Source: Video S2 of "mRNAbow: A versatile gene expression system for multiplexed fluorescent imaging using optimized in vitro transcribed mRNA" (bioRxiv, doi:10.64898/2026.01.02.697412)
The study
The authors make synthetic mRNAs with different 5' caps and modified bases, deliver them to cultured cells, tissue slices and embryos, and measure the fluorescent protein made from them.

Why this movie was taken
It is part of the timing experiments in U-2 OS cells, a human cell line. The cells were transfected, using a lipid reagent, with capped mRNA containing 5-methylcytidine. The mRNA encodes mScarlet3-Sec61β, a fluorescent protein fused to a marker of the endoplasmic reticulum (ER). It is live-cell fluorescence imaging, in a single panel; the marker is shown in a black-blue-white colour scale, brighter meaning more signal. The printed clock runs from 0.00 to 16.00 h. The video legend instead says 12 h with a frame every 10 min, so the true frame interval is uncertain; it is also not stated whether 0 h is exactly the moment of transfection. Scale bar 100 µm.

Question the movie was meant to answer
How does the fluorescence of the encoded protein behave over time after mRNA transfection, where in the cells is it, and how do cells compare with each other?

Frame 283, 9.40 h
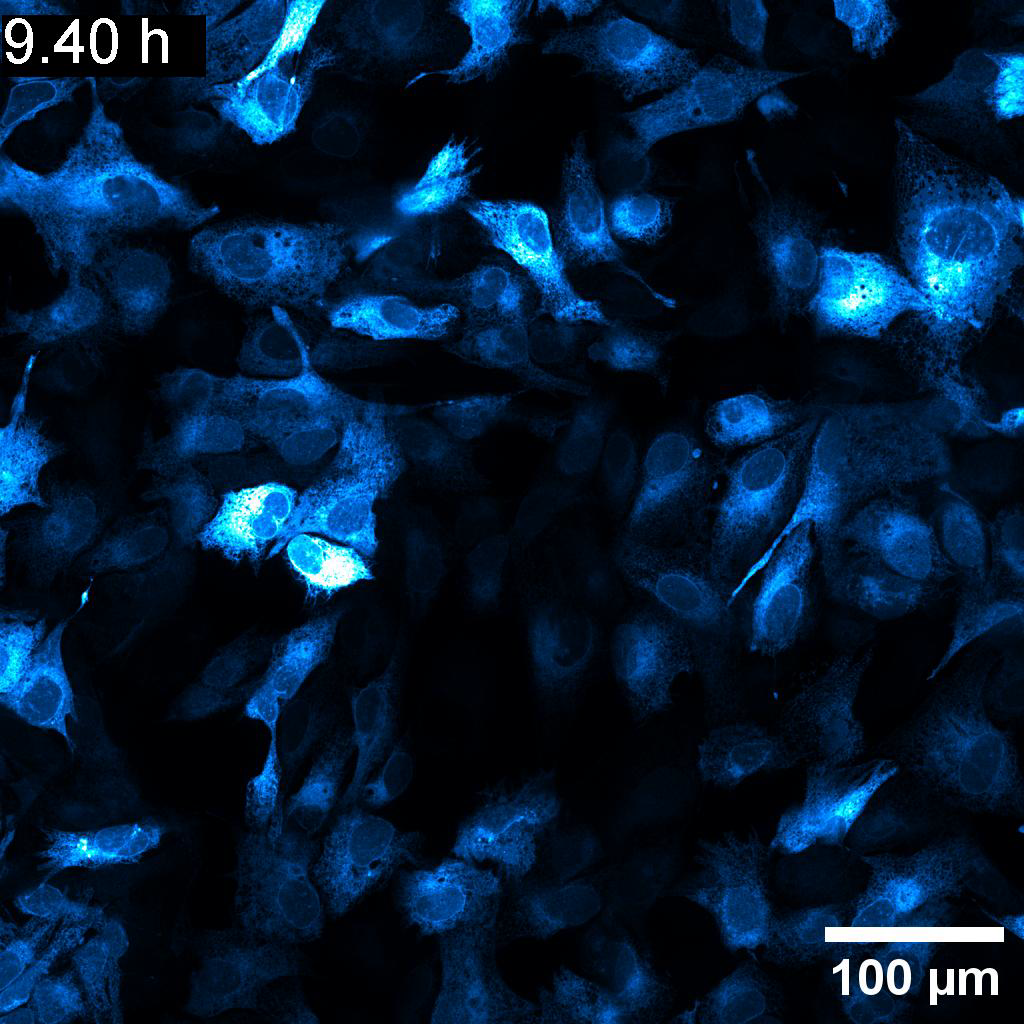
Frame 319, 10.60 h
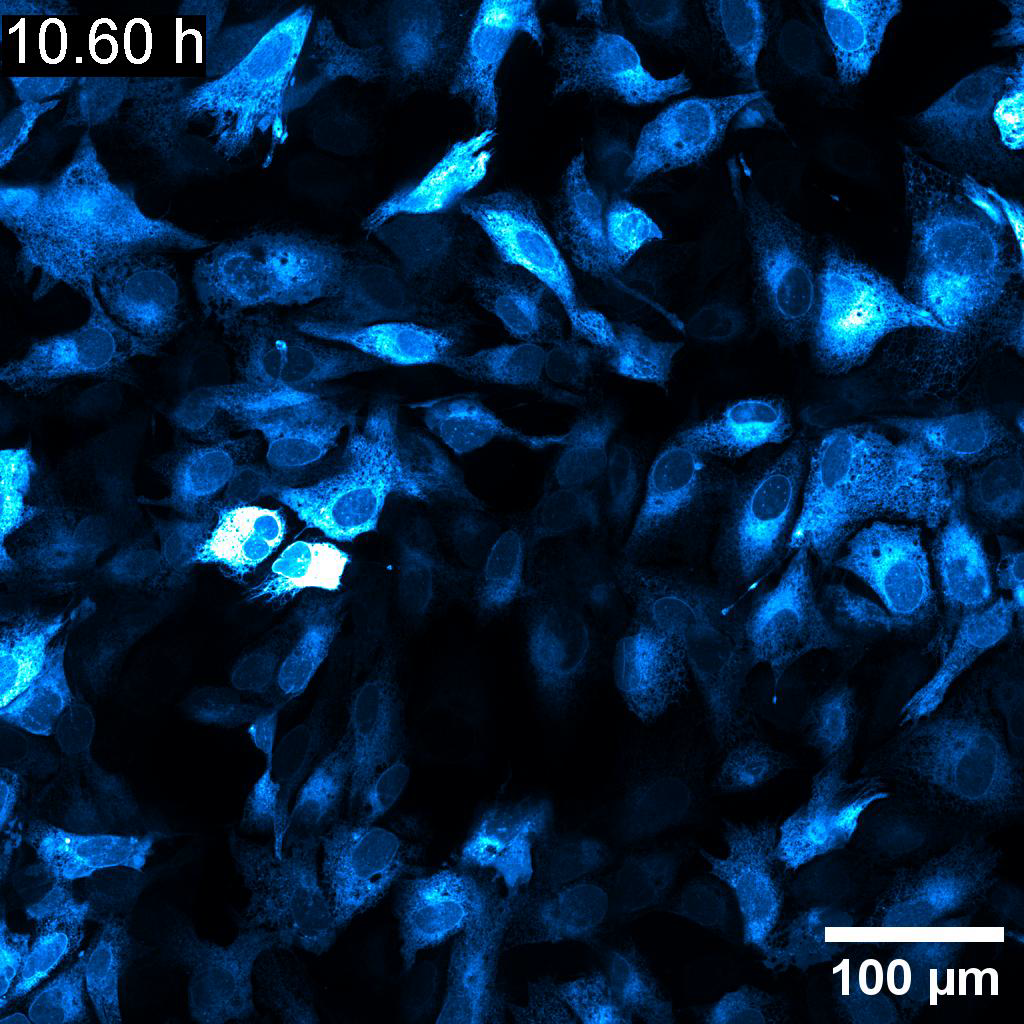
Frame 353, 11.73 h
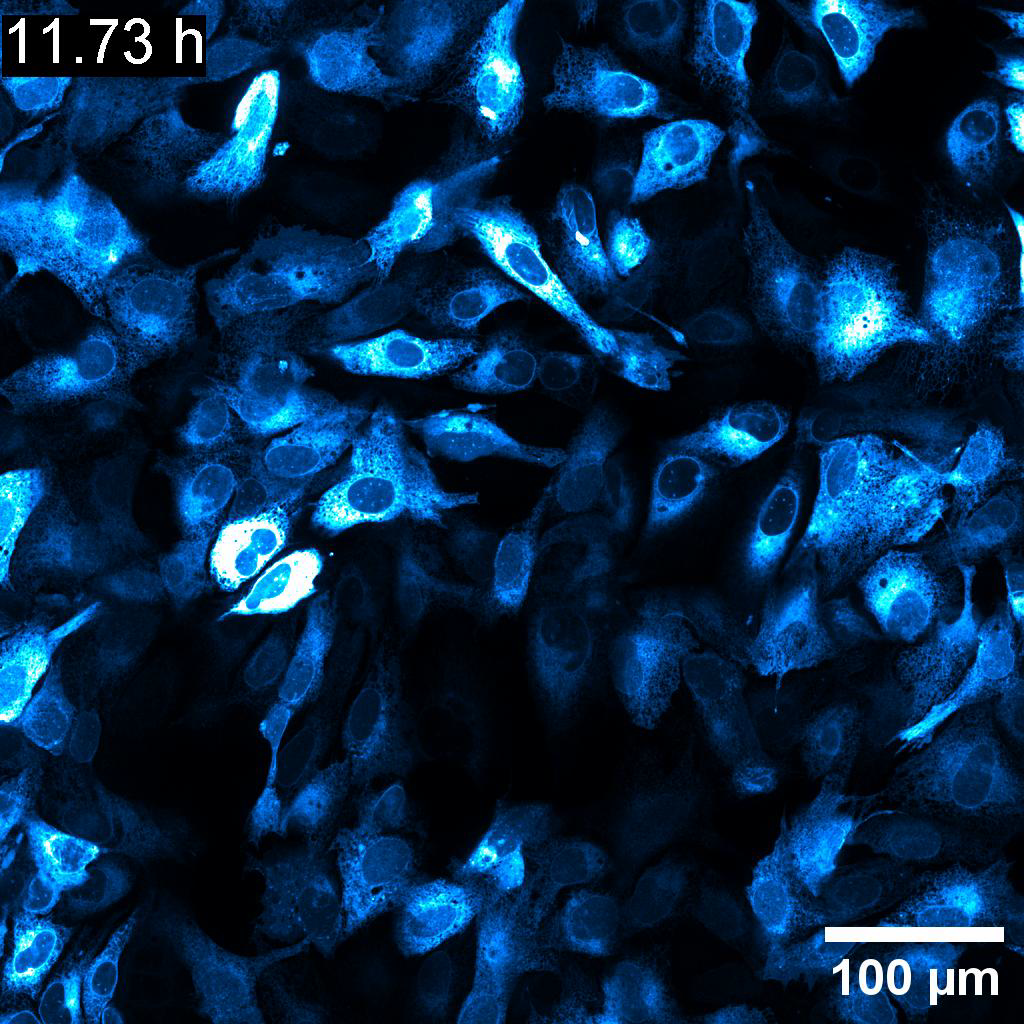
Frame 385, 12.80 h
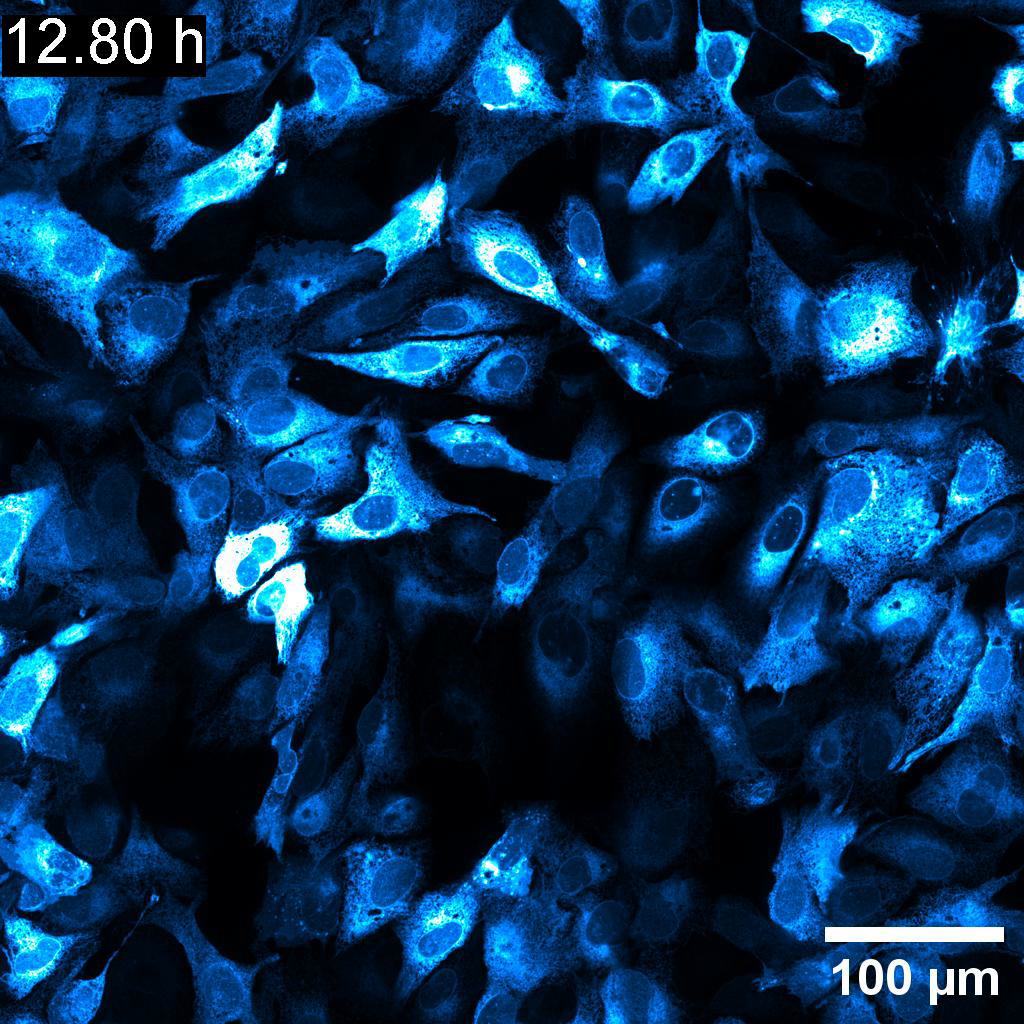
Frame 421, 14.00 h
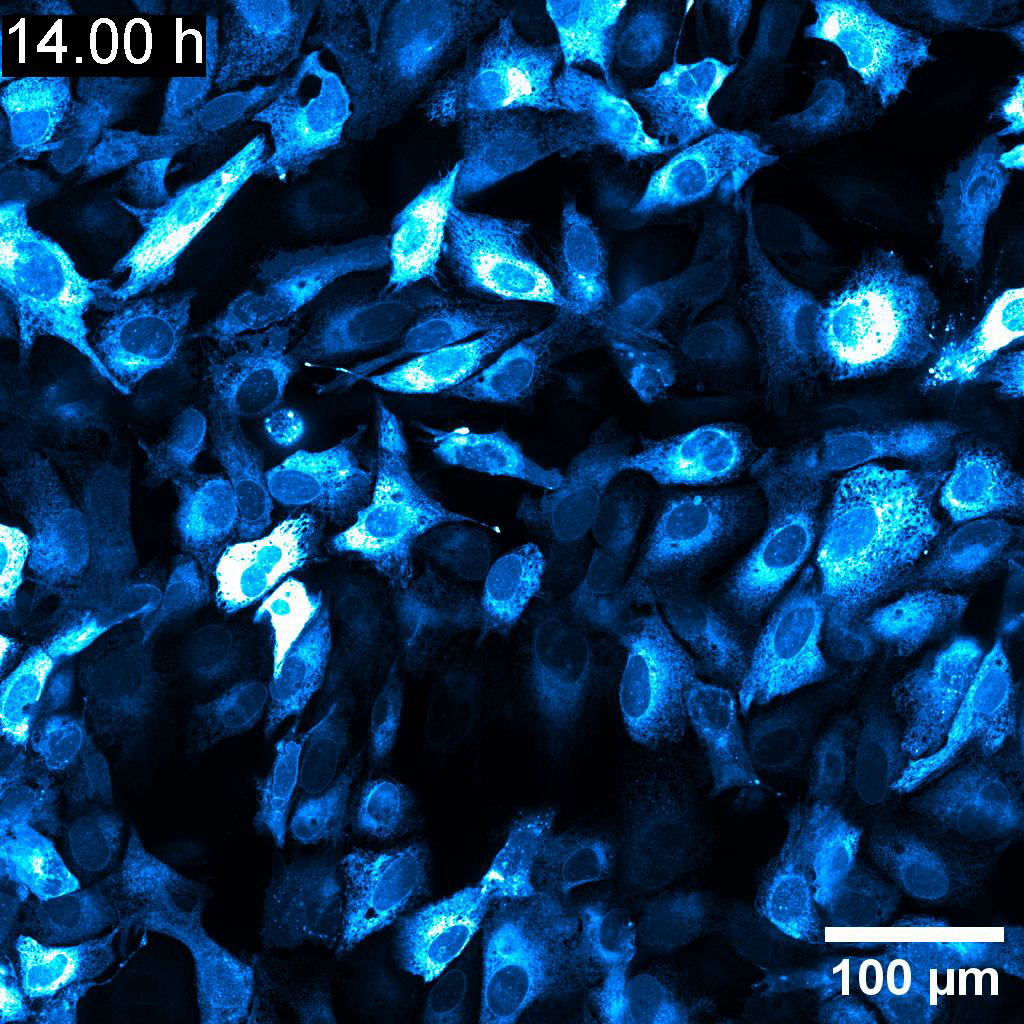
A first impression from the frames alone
The ER breaks into fine puncta across the whole cell while the shrinking nucleus fills evenly with signal. Seen: at 11.73 h the cell has a normal network and nuclear rim. At 11.87 h its ER is a field of separate dots and the nucleus is a small, evenly lit disc. Known: a sharp rise in cytosolic calcium or loss of plasma-membrane integrity can rapidly fragment the ER. A tail-anchored protein should not fill a nucleus. Inference: this looks like membrane-rupture death that differs from the blebbing cells, and the lit nucleus may be collapsed envelope seen face on, released or cleaved mScarlet3 binding chromatin, or ER piled over it. ER fragmentation may therefore report the moment of cell failure.

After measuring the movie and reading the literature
One dying cell's ER shatters within one frame
In one cell, the endoplasmic reticulum turns from a network into separate-looking dots between two frames and the nucleus shrinks about fourfold over the next few frames, unlike another cell in the same movie that dies by contracting and blebbing.

What cannot be tested comes first. This single-channel movie has no death dye, calcium reporter, DNA stain or photobleaching, so the cause, membrane rupture and the disconnection of the dots are inference. The measured event rests on one cell.

In that cell the observation is real. The ER is normally one connected network that includes the outer nuclear envelope. The cell at upper left of the bright pair has a normal network and nuclear rim to frame 352, looks slightly altered at 353, and is a field of dots at 354, 11.77 h. Dots in a fixed box go from 27 to 68, with no step in the touching neighbour. Four of five regions change in the same frame; the crowded perinuclear one changes weakly. A screen of frames 250-481 ranks this event first.

The nucleus shrinks from about 560 to 143 square microns by frame 357. A second method agrees, and the neighbour's nucleus does not shrink. The rim is gone by 354 and most shrinkage follows, but area may already be falling at 353-354, so the strict order is not resolved. The claim that the nucleus fills is wrong: it was evenly lit before, rises by about a quarter, and area times intensity falls to a third. Shrinkage with ER above and below is enough.

Two results count against a simple story. Signal in the cell's footprint falls 42% in five frames, which rearrangement alone does not predict. The first reader's second cell shows dots by eye, but its dot count does not rise, so it is not a repeat.

One other cell is a useful contrast: it contracts at frame 468, with its nuclear outline visible, then splits into large blebs, the expected form of apoptosis. The dotted cell stays spread and fades. A necrosis-like death with ER vesiculation or beading is the best reading (0.75). Calcium overload is plausible (0.5), because calcium entry fragments neuronal ER within minutes.

The paper does not report it in the passages read. Its only figure of this experiment stops at 10 h; Figs 1 and 2 measure other things. No other movie shows the ER.

Against Kucharz et al., the remainder is one spontaneous case in a human cell line with nuclear shrinkage alongside. The deciding test is an ER marker with a calcium reporter and an impermeant DNA dye at seconds per frame, plus photobleaching of the dots.

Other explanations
1. Focus or stage change. For: 42% signal loss in the footprint. Against: touching neighbour and its nucleus unchanged, whole field shows no step, dots are sharper. 0.03 for cell A; about 0.4 for cell B.
2. Apoptosis. For: nucleus shrinks. Against: no contraction or blebbing, unlike the one contrasting cell. 0.12.
3. Survival after reversible ER fission. For: such fission can reverse. Against: nucleus to about a quarter of its area, fading without recovery. 0.05.
4. Beads still joined by thin tubes rather than separate vesicles: untested, dots near resolution limit; 0.3, compatible with the best reading.
5. Released or cleaved mScarlet3 on chromatin. Against: interior already lit; area x intensity falls to a third. 0.05.
6. The lit disc is ER or envelope above and below, concentrated by shrinkage: 0.75, inference.
7. Origin of the death (light, transfection reagent, protein load, background) cannot be told apart; no untransfected or unilluminated control.

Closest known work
Nearest opened: PMC2668765 (Kucharz et al. 2009, opened in part). Same: whole-cell ER goes from network to dots within 1-10 min, before visible damage; ionomycin does it too; it is reversible if stopped early; beads on a string discussed. It cites calcium-driven ER fission in non-neuronal lines (its refs 21, 22, not opened). Different: neurons, applied stimulus, lumenal marker. Left as new here: one spontaneous case in a U-2 OS cell with a membrane marker, with loss of the nuclear rim and about fourfold nuclear shrinkage alongside. Not opened: PMC6294780 (pyroptosis dynamics), PMC4629133 and PMC8117276 (forms of death); background leads only.

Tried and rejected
Tile-contrast screen did not recover the known cell (edges dominate) and was discarded. Dot-density screen recovers A but misses B, so gives no death rate. Dot count in B: no rise. Cell rounding at 408-420 rejected as a death: two bodies by 440 that spread by 450 suggest division. S1 tracking: unverified disappearances. Texture correlation at lag 6 is low in both cells, uninformative. Connected-area threshold includes adjacent ER at 353-354 (789, 647 um2), so ray measures were used. Searches 18, 19, 25, 26, 29-31, 33-35 found no closer match in the open subset.

